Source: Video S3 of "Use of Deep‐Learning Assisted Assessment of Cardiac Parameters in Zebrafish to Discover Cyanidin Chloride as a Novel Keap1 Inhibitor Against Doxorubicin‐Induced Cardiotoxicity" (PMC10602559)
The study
The authors use zebrafish larvae to study the side effects on the heart of doxorubicin (Dox), a chemotherapy drug, and to screen natural compounds for protection. In their model, larvae are put in 65 µM Dox plus 10 µM FeCl3 at 30 hours post-fertilization for 30 h, then kept in fresh medium; hearts are filmed at 100 hours. Larvae are anaesthetised with tricaine for heart imaging; age and anaesthesia are not stated separately for this movie.

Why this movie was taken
It is the blood flow recording of a control larva, to be compared with a Dox-treated one. The line is Tg(LCR:eGFP); the paper does not explain the marker, but this line is generally used to label red blood cells green. Single panel, one whole larva, green fluorescence only. Frame interval, duration and scale are not given.

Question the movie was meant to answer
What does blood flow look like in this larva, where are moving fluorescent cells seen, and how steadily do they move?

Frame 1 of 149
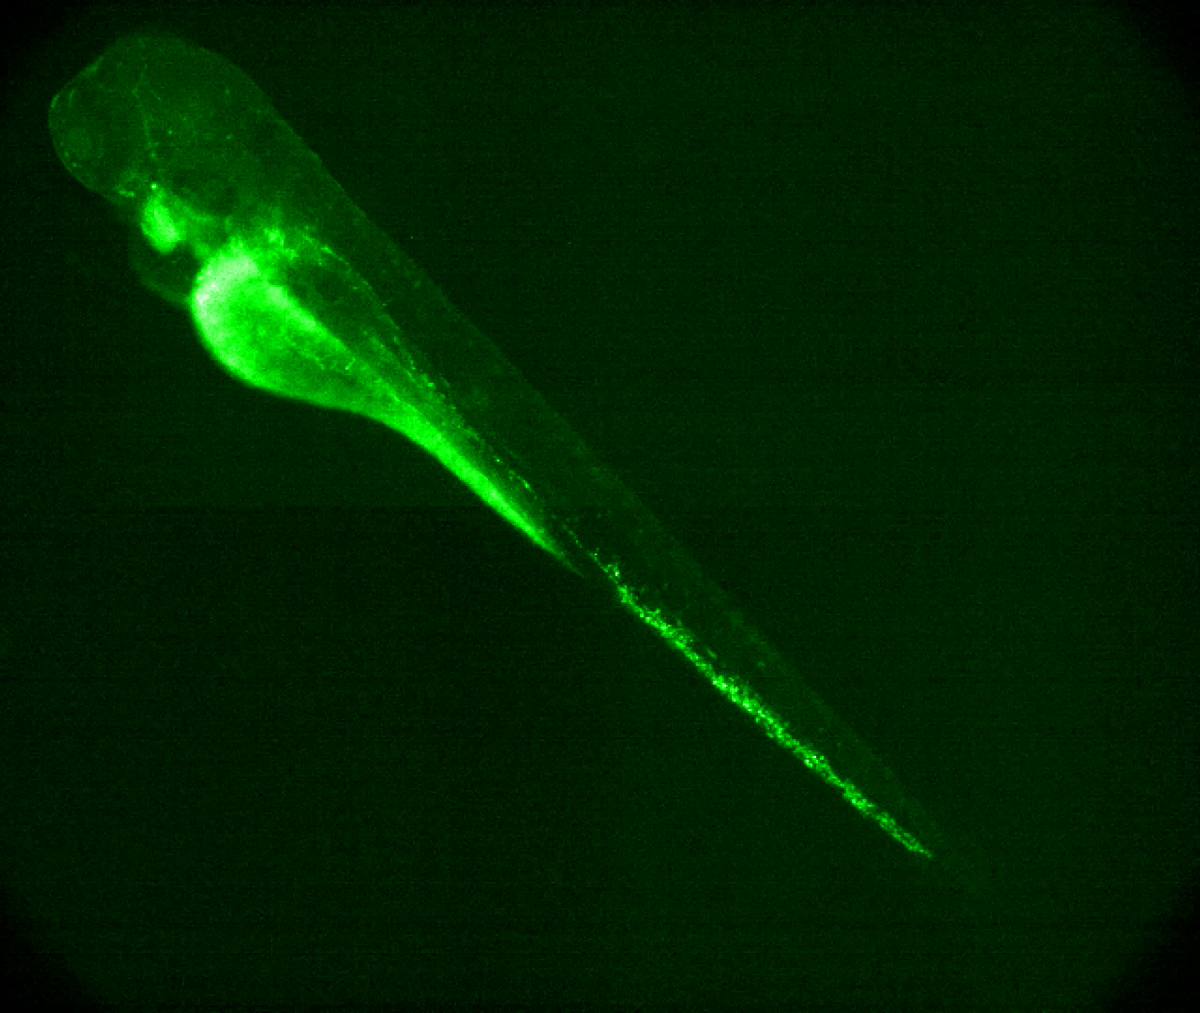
This larva runs a closed circulation: the two-chambered heart collects venous blood in its atrium and its ventricle ejects it toward the gill arches, from where it reaches the head and the dorsal aorta. Blood runs tailward in the aorta and returns through the caudal and cardinal veins. LCR:eGFP, a globin-control reporter, generally marks erythroid cells, so each bright speck is probably a red cell acting as a natural flow tracer. Doxorubicin can weaken the pump, and slower or uneven cell movement would expose that.

Labelled cells already occupy the circuit. The compact bright heart below the head is probably filled with them, and scattered cells line the trunk vessels above the yolk extension. The densest band lies ventrally in the tail, where the caudal vein and the caudal hematopoietic tissue lie together; no separate aortic stream stands out above it. The yolk's diffuse glow is probably largely autofluorescence rather than blood. A dark, roomy pericardial space separates the heart from the yolk. In the paper's other blood-flow movie the heart lies against the yolk and the aorta and vein are full, so this larva may be the treated one despite the file order. One still cannot show whether any cell is moving.

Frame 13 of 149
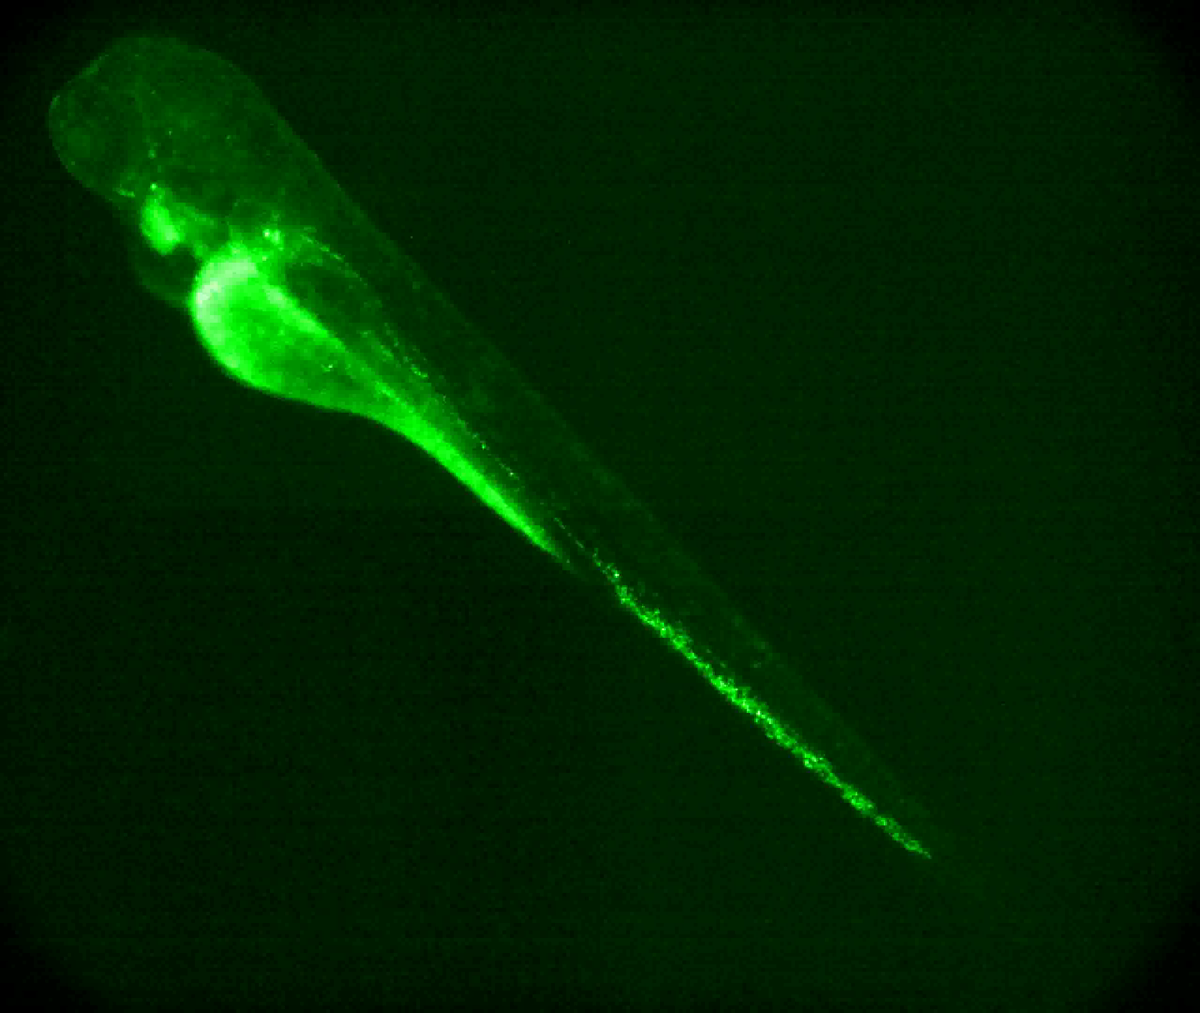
Red cells are moving slowly through the trunk, and their direction can be read. Along the main row above the yolk extension, cells advance together toward the head, keeping their order and spacing while the body stays put; a bright pair beside the extension moves about 1.6% of body length. Headward flow makes this row probably the posterior cardinal vein, returning blood to the heart. A few cells just dorsal to it step tailward, as expected in the dorsal aorta, but they are sparse.

The heart completes about one beat: its labelled pool lengthens to fullness around frames 4 to 8 and is short again by frames 11 to 13. On the yolk flank a cell creeps headward, probably in a subintestinal vein. The ventral tail band behaves differently: most of its specks keep their places, so many are probably resident, slow or trapped erythroid cells rather than a free-running venous stream. The fainter head vessels now are probably lost image detail, not reduced perfusion.

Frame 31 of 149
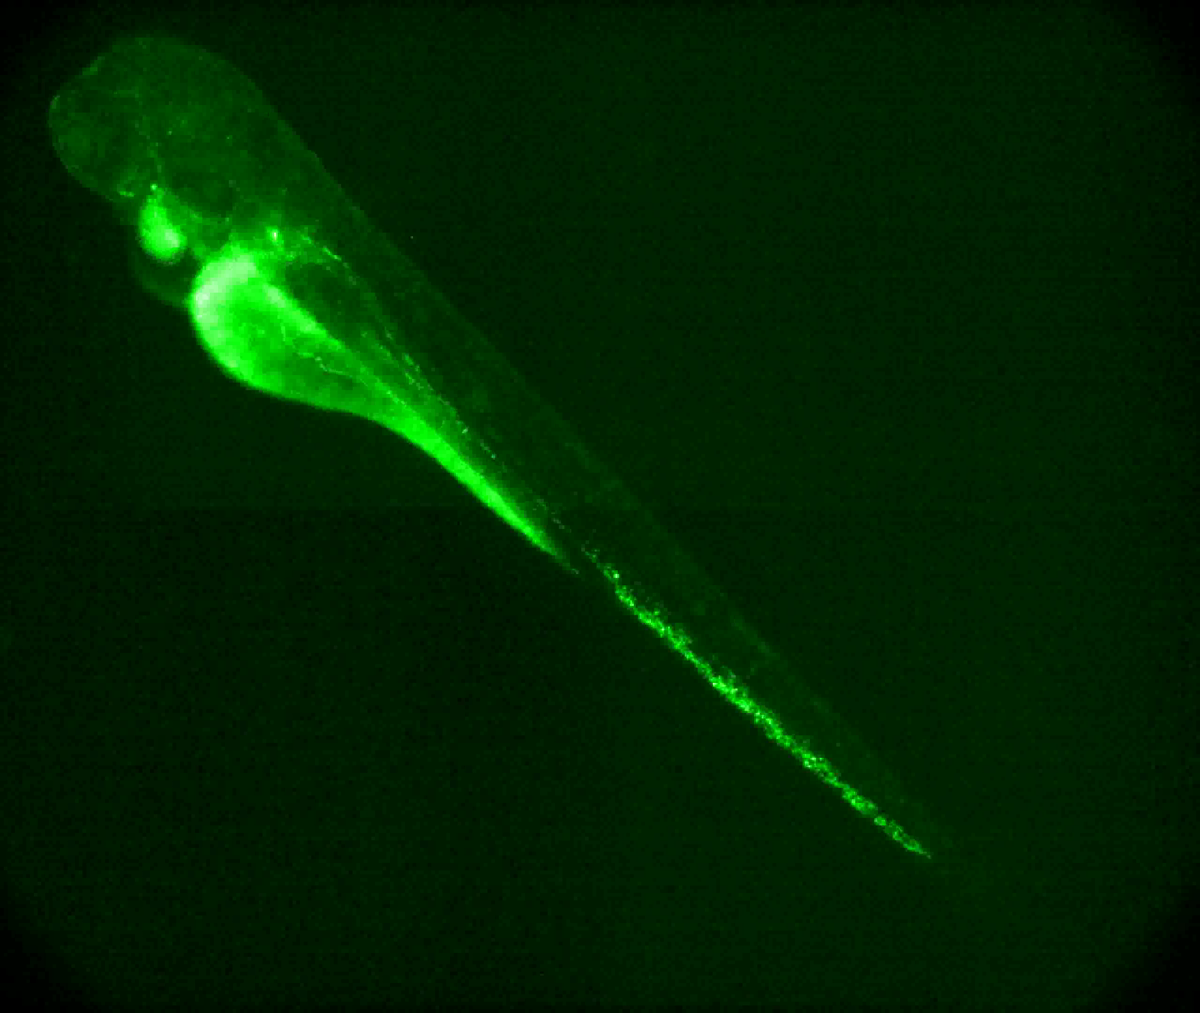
The heart keeps driving the circuit at a steady pace: its blood pool is full around frames 16 to 20, short by frames 23 to 26, and full again now, so successive fillings are about 12 frames apart. The frames are close enough together to follow a single filling and emptying, although no clock converts this to a heart rate.

In the trunk the venous row continues headward, its bright pair advancing about another 2% of body length. From about frame 24 one cell on the sparser dorsal track runs tailward at roughly twice that speed or more, supporting aorta above and posterior cardinal vein below. Far fewer cells are seen on the aortic track.

A line of signal crosses the yolk flank, where a bright cell runs headward. That is probably a subintestinal vein, in which flow is known to follow the cardinal vein's direction (PMC4689221). The tail band keeps its density and most of its pattern, so cells there exchange little over this interval. Fine head vessels are again discernible.

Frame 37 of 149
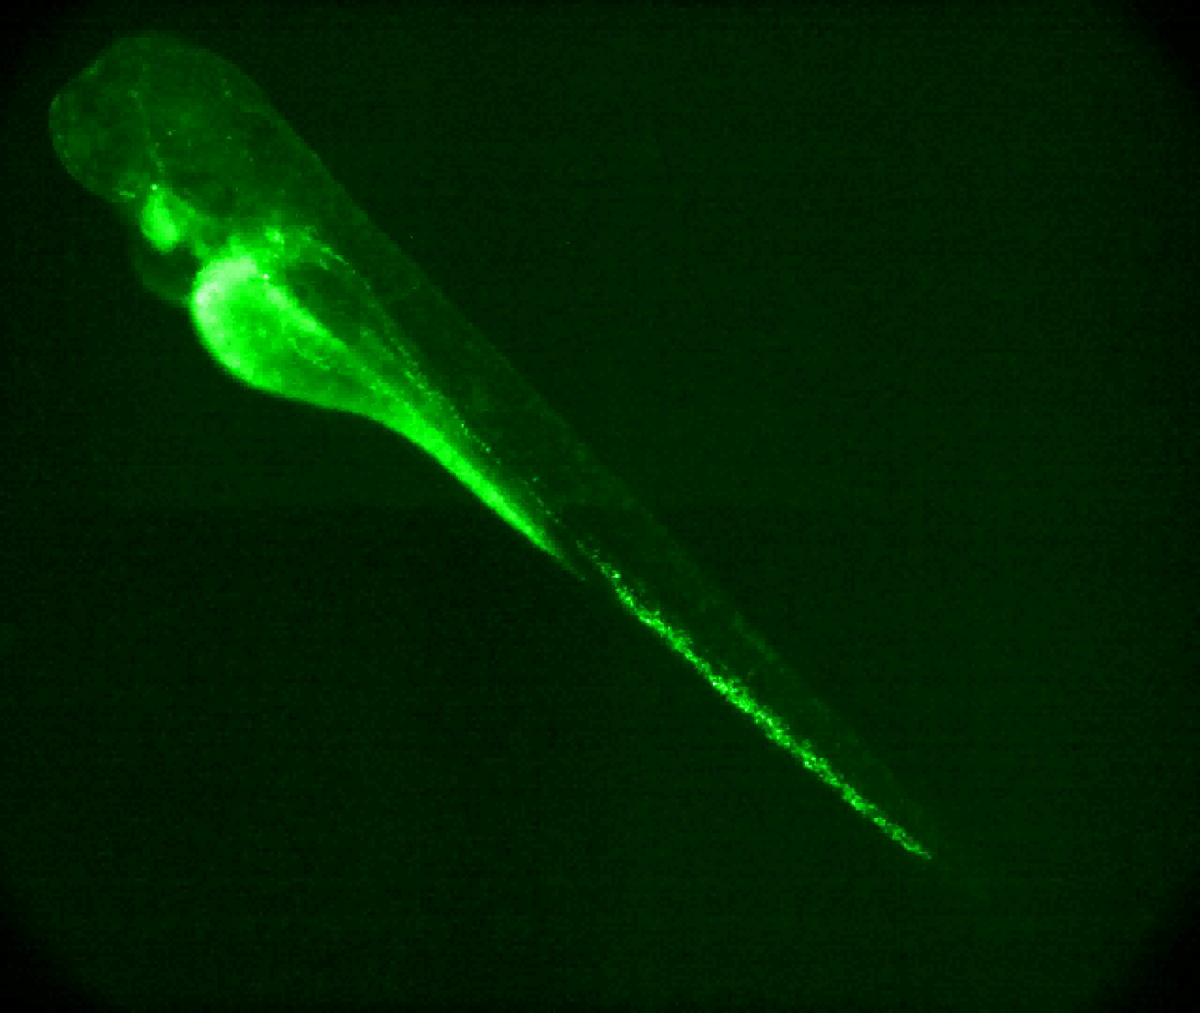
The heart goes from full to partly emptied in one continuous step of its cycle: its labelled pool is fullest until about frame 33 and has shortened by the end. The small bright point at its headward tip stays put throughout, so it is probably blood in a fixed vessel there, either the outflow tract or a head vein passing beside it, rather than a passing cell.

The yolk-flank vessels are clearer. Several cells follow one another headward along the line noted earlier, which later looks more like a loop. This supports red cells threading the subintestinal vessels and draining forward, and makes a chance passage of one cell less likely.

Above the yolk extension the venous row keeps moving headward as a train with preserved order, while the single aortic cell continues tailward and fades from view. More specks show in the head at the end, but detail sharpens there at the same time, so this is not evidence of increased perfusion. The tail band holds its density and most of its pattern.

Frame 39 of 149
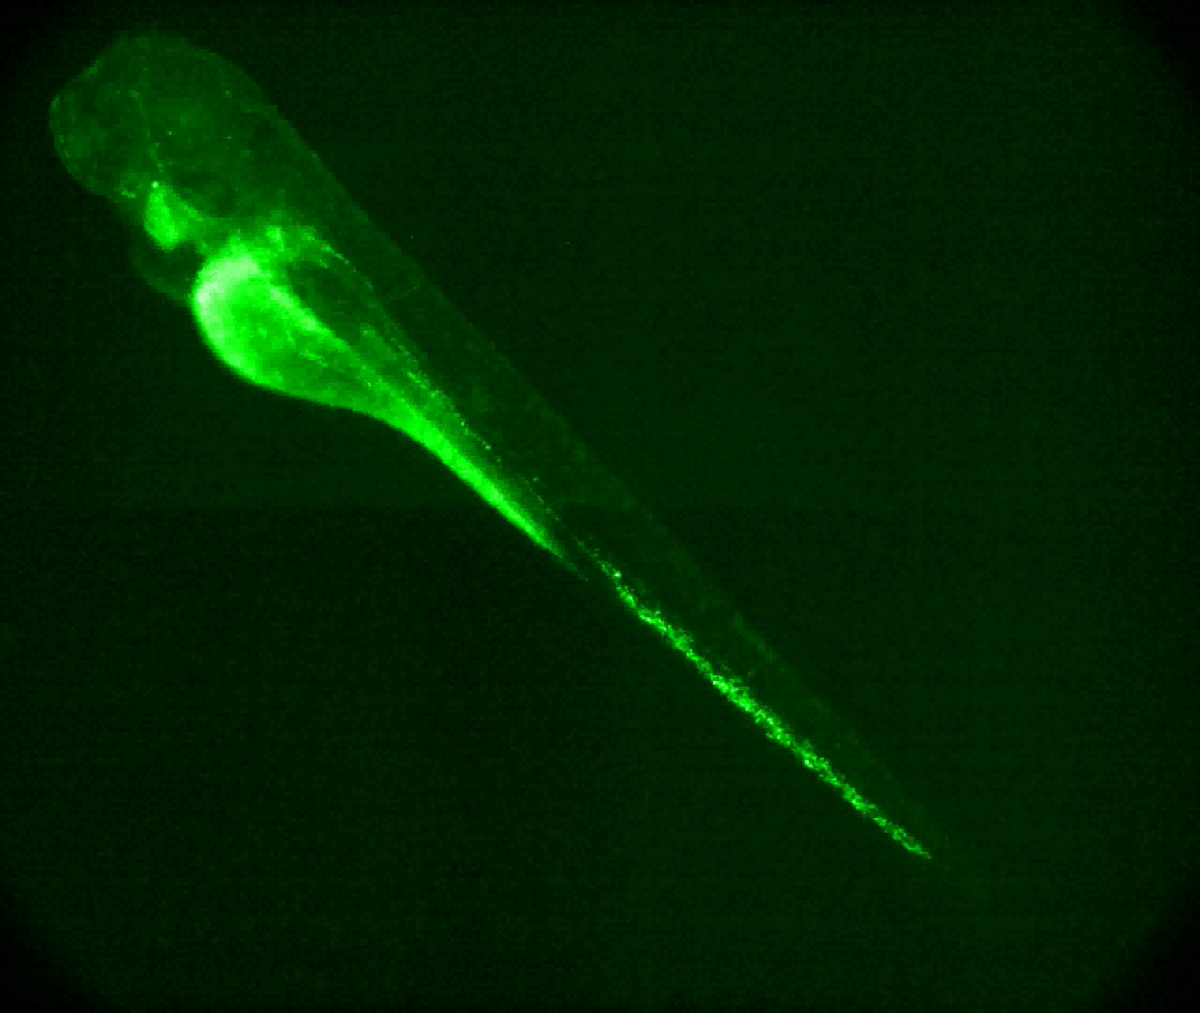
The heart reaches the end of an emptying: over these two frames the labelled blood pool goes from a partly shortened drop to its narrowest outline of this beat, while the bright point at its headward tip holds its place. Because the pool has been shortening continuously from the preceding full state, this is the close of ejection rather than the start of filling, if the pool is mainly the ventricle.

Red cells keep moving through the smaller vessels too. A single bright speck on the dorsal edge of the yolk is gone now, probably a cell carried onward or out of focus. The loop on the yolk flank shows as a short, broken row of specks, as expected if cells pass through the subintestinal vessels intermittently and outline only part of the path at any instant.

The venous row above the yolk extension barely advances in so short a time, which fits its slow headward flow. The tail band is essentially unchanged.

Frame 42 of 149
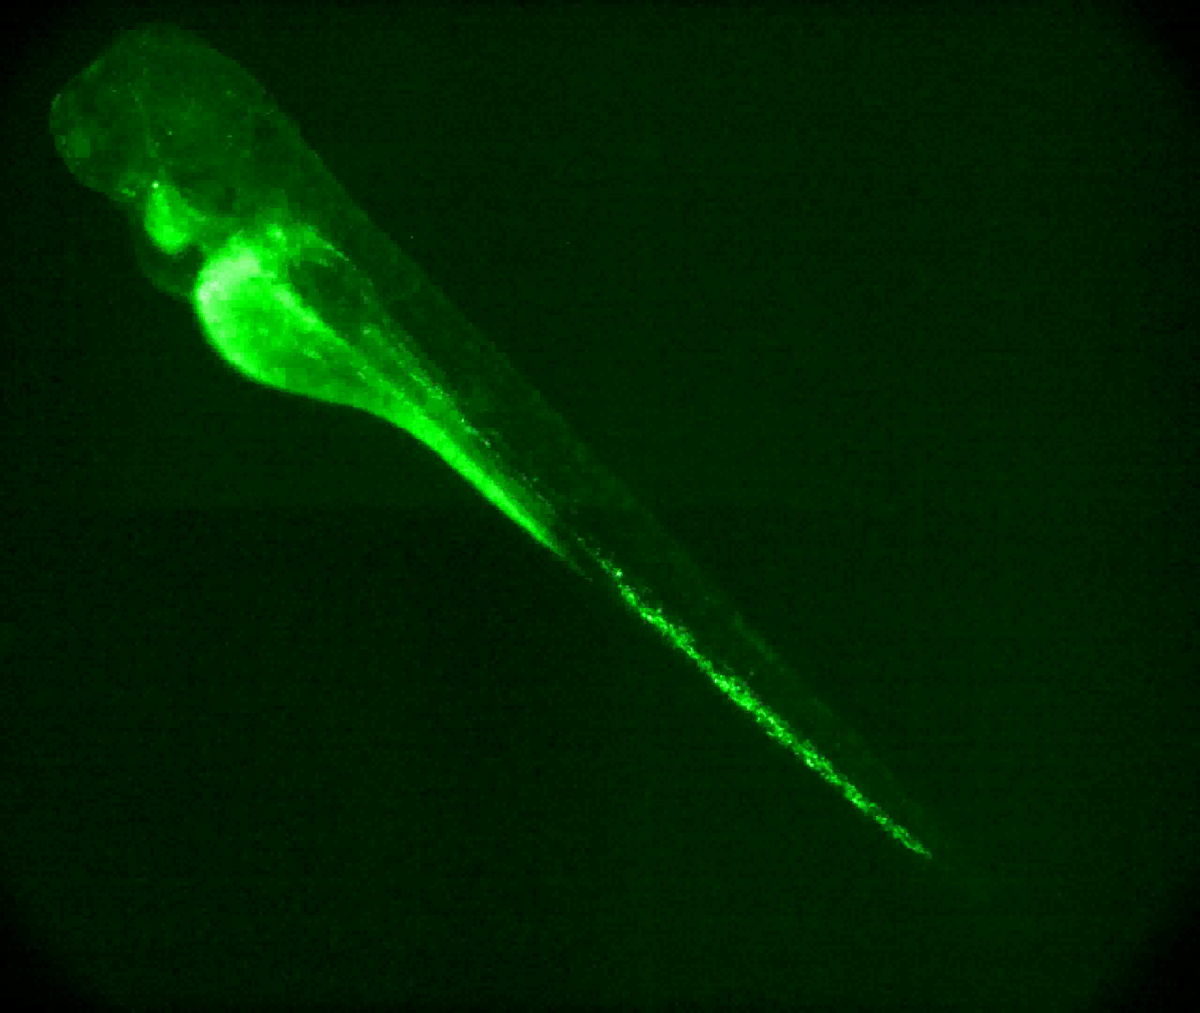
The heart's blood pool fills again: it is at its smallest at the start, enlarges within a sample or two, and is a smooth drop with a blunt tailward end now. The changing part is probably the ventricle, refilling from the atrium. It follows directly on the narrowing just before, so this is the relaxation of the same heart after that contraction, about 12 frames after the previous filling.

The whole larva shifts slightly as this happens, so small displacements of every vessel together should not be read as flow. Within the trunk the venous cells keep their order along the main row, including a short cluster above the start of the yolk extension, consistent with continued slow headward return. The row on the yolk flank is fainter where fine detail also softens, so this is not evidence of lost gut perfusion. The tail band keeps its density.

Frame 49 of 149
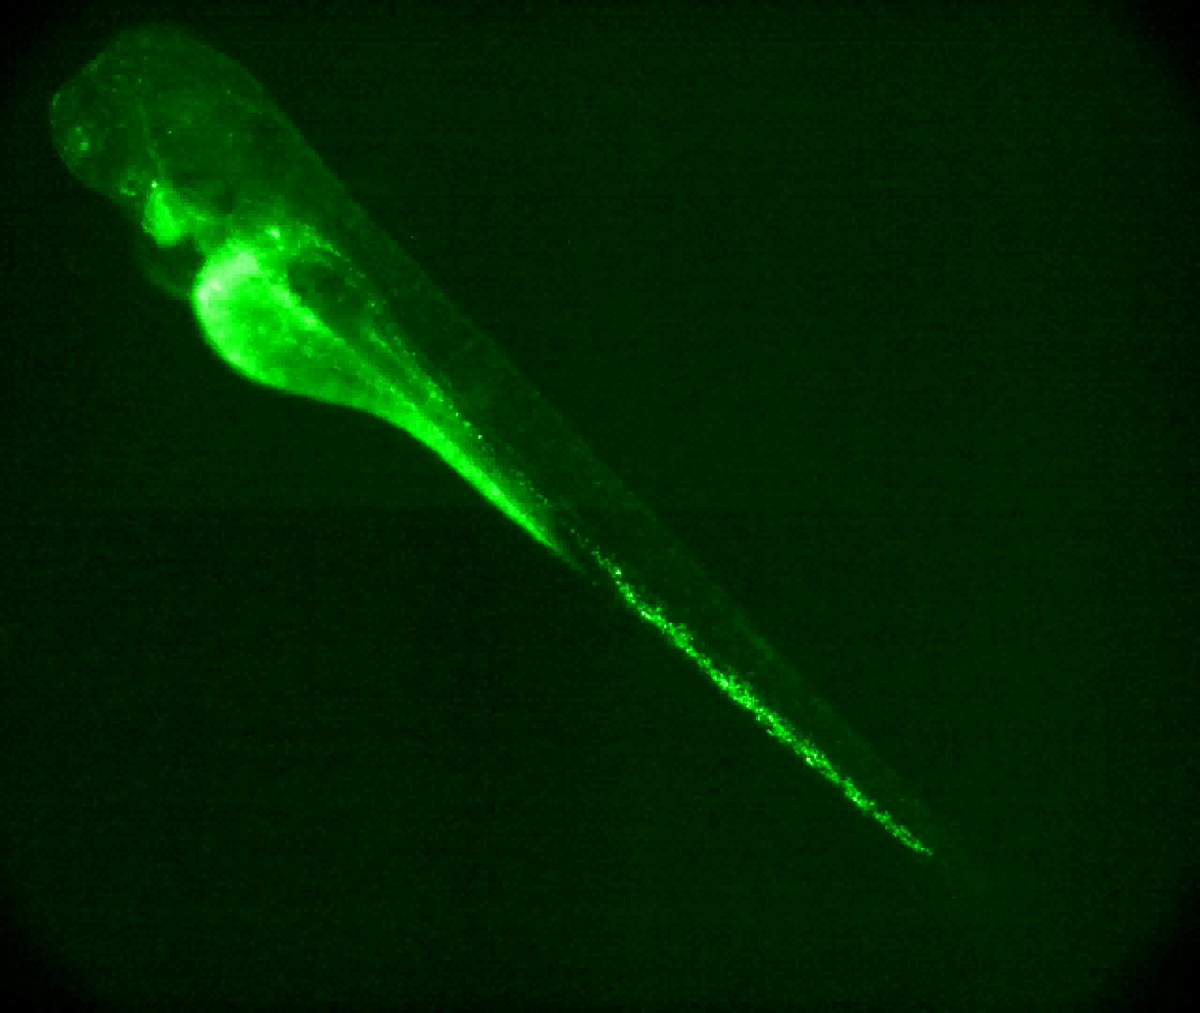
The heart goes from full back to emptied. Its blood pool is a rounded drop for the first few frames, begins to shorten by frame 45, and stays short and narrow through the rest of the interval. One filling and one emptying therefore account for the whole stretch. The short phase is about as long as the full one, so the pump spends time at both extremes rather than snapping between them.

Red cells in the vein above the yolk extension keep creeping headward together, with the bright pair advancing less than 1% of body length; the short cluster farther forward disperses along the same row. Bright spots emerge late at the eye, but they sit within the lens, so a glint as the larva shifts slightly is more likely than cells in ocular vessels. The tail band keeps its density and most of its fine pattern.

